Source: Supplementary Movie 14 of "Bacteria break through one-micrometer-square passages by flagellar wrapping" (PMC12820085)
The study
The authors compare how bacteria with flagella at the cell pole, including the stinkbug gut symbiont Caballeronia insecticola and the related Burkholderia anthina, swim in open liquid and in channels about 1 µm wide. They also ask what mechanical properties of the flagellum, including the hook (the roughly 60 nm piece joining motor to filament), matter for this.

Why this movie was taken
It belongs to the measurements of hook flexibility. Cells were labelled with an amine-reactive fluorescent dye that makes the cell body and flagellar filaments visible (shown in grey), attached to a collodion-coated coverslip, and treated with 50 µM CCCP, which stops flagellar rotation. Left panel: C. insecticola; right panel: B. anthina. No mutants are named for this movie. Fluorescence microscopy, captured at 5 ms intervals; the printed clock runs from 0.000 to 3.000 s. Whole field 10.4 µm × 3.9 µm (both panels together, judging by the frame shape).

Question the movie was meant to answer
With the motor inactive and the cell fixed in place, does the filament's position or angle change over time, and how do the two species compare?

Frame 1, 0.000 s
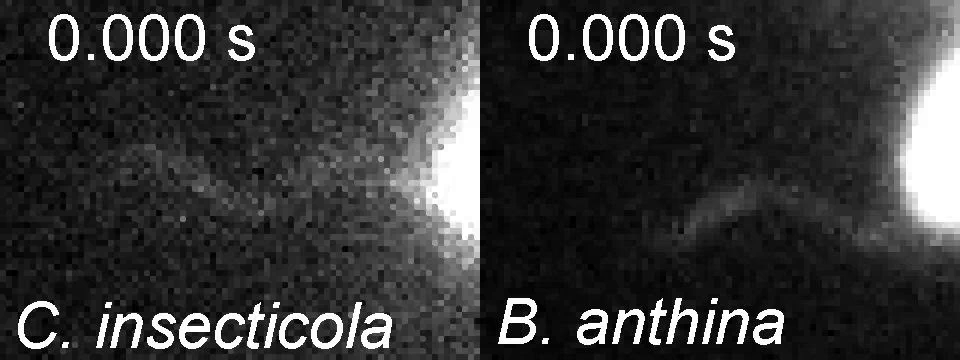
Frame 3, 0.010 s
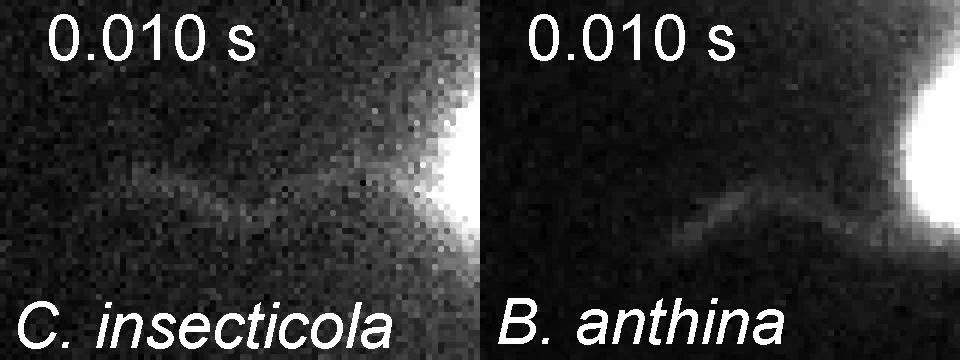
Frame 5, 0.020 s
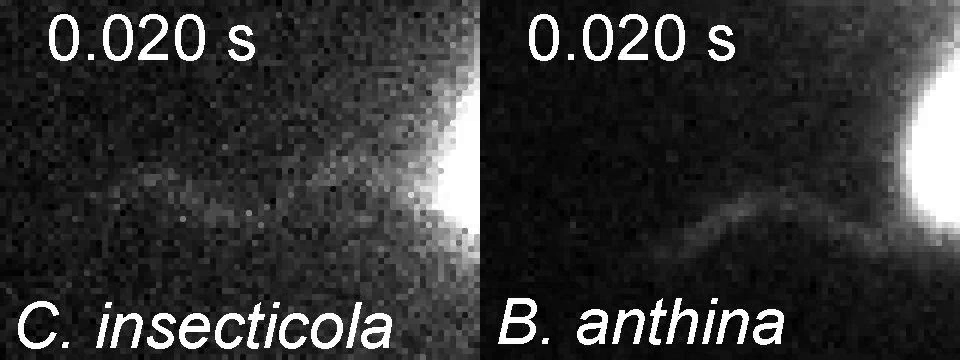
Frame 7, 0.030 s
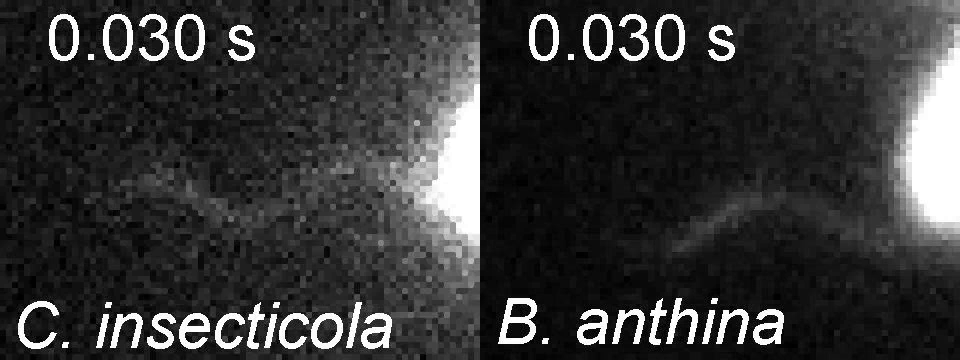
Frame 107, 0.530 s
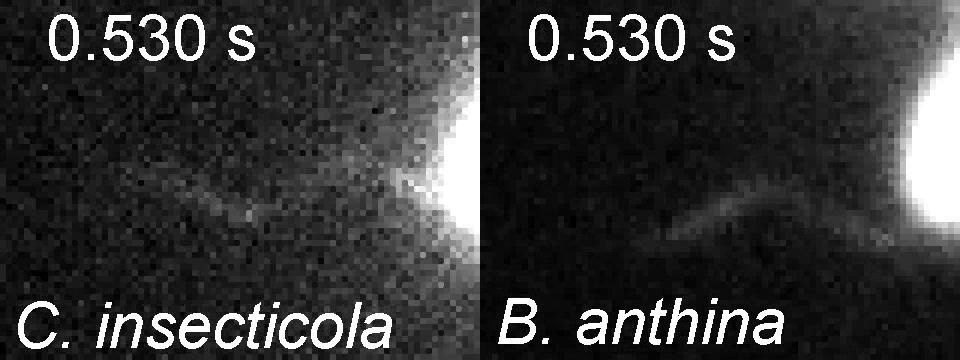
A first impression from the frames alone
The unpowered C. insecticola filament wobbles about twice as widely as the B. anthina filament, suggesting a softer polar hook. Frames, as tracked in the notes: with the body immobile and CCCP present, angular SD is about 2.3° in C. insecticola and 1.2° in B. anthina, and the difference persists when equal lengths near the base are compared. Established: for a thermally driven hinge, angular variance is kT divided by the rotational spring constant, whatever the filament length. Inference: the C. insecticola hook is several-fold softer. This matters because a compliant hook could let a polar filament fold back and wrap the body in a narrow channel. The limits are one cell per species, possible glass contact and an unknown number of filaments.

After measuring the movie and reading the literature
Stalled flagellum wobbles more in the stinkbug symbiont
In the one cell filmed of each species with motors switched off, the stinkbug symbiont's tail jiggles roughly 1.2 to 1.7 times as widely as its relative's, less than the twofold first claimed; the source paper already reports the effect over many cells, as a softer joint at the base of the tail.

A bacterium that wraps its polar flagella around its body must fold them at the base, and the hook is the obvious joint. Here the motors are stalled with CCCP and the bodies stuck down, so the remaining swing should be thermal. The tests that would settle the cause from this movie, namely filament number, height above the glass and further cells, cannot be run: there is one cell per species.

The measurement does not reach the claimed factor of two. A robust spread ratio is 1.17 with an interval that includes 1, and the near-base comparison is inconclusive. A first, linearised tracker found no clear difference. I replaced it because its output was flat-topped, but after seeing its result.

What is seen is still a real swing. Matching each decoded frame to a rotating filament template gives 2.56° for C. insecticola and 1.89° for B. anthina. Split halves agree and still synthetic filaments read near zero. The ratio is 1.35 (1.12-1.61), and no resample reached 2. With the pivot moved to the still point at the body end it is 1.56 to 1.73. In both cells one mode dominates and near and far parts turn together, as for a hinge at the pole. The B. anthina body moves slightly with its filament; removing that gives a ratio of 1.58. So the direction is likely right for this pair and the size was overstated.

A softer hook is the best explanation, but the movie does not show it. It cannot separate a softer hook from a bundle with fewer filaments, or from glass contact. The evidence for the hook comes from the paper, where exchanging flgE between the species moves the spread with the hook gene, in 6 to 15 cells per strain (Fig. 4d).

The source paper reports the whole finding: this movie, spreads of 0.038 and 0.018, the equipartition formula and a fivefold stiffness difference, with example histograms in Fig. S8 and simulations in Fig. S9. The formula was used before on E. coli hooks (PMC9133114), and hook stiffness and torque were already known to set wrapping in a model (PMC9021275). Nothing is left as new.

Two reporting slips seem likely: the printed B. anthina stiffness is lower than that of the species called softer, and two spread values look interchanged between text and Fig. 4d. The filmed B. anthina cell also swings more than the plotted range by my tracking, most likely a difference of method.

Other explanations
For the difference between these 2 cells; probabilities are judgement and add to about 0.4. 1. Different number of filaments in the bundle (0.2): for, a 1.8- to 3-fold variance ratio is what one against two or three parallel hooks could give; filament number cannot be read here, so the test could not be run. Against, only the paper's swaps, which speak for its sample and not this pair. 2. Glass contact or hydrodynamic restraint of B. anthina (0.1): for, height above glass is unknown; against, its displacement rises steadily with distance and shows no stuck stretch. Not excluded. 3. Measurement choice or residual noise in the dimmer C. insecticola panel (0.07): for, MAD ratio CI includes 1 and the linearised estimator found no difference; against, split-half agreement and the still-filament control. 4. Bending along the filament (0.03): against, proximal-distal agreement and small second modes; proximal C. insecticola data are noisy. 5. Body motion (under 0.02 as cause of the excess): present in B. anthina, the less mobile filament, and removing it widens the ratio to 1.58.

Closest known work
Nearest: PMC12820085 (opened), the source: same movie, measurement, formula, hook interpretation, hook swap and link to wrapping; differs in having many cells and a larger ratio. Nothing of the finding is left as new. PMC9133114 (opened in passages): same equipartition formula and 60 nm hook, used on bead-tethered E. coli motors; no species comparison or wrapping in the passages read. PMC9021275 (opened in passages): simulations of a P. putida-like cell in which hook bending modulus and motor torque set pull versus wrapping; no stalled-filament measurement in the passages read. PMC6126814 (search result only): Salmonella hook-length variants and bundle stability. Three searches run.

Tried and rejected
Linearised estimator: no species difference; replaced after the fact by the non-linear fit, so it stays as counter-evidence. Single pivot at the visible junction: replaced by a free fit and pivot scan, because the B. anthina base is partly hidden. First body-edge measure: too noisy, repeated with split halves and an injected rotation recovered with slope 1.19 and 0.99. 'Difference is only pixel noise': rejected by split-half and still-filament controls. Correction to my first submission: it called my absolute spring constants unit-unsafe; the units are pN·µm and are correct, and it did not report the robust SD ratio or the B. anthina body motion. Not possible here: filament count, height above glass, more CCCP cells.

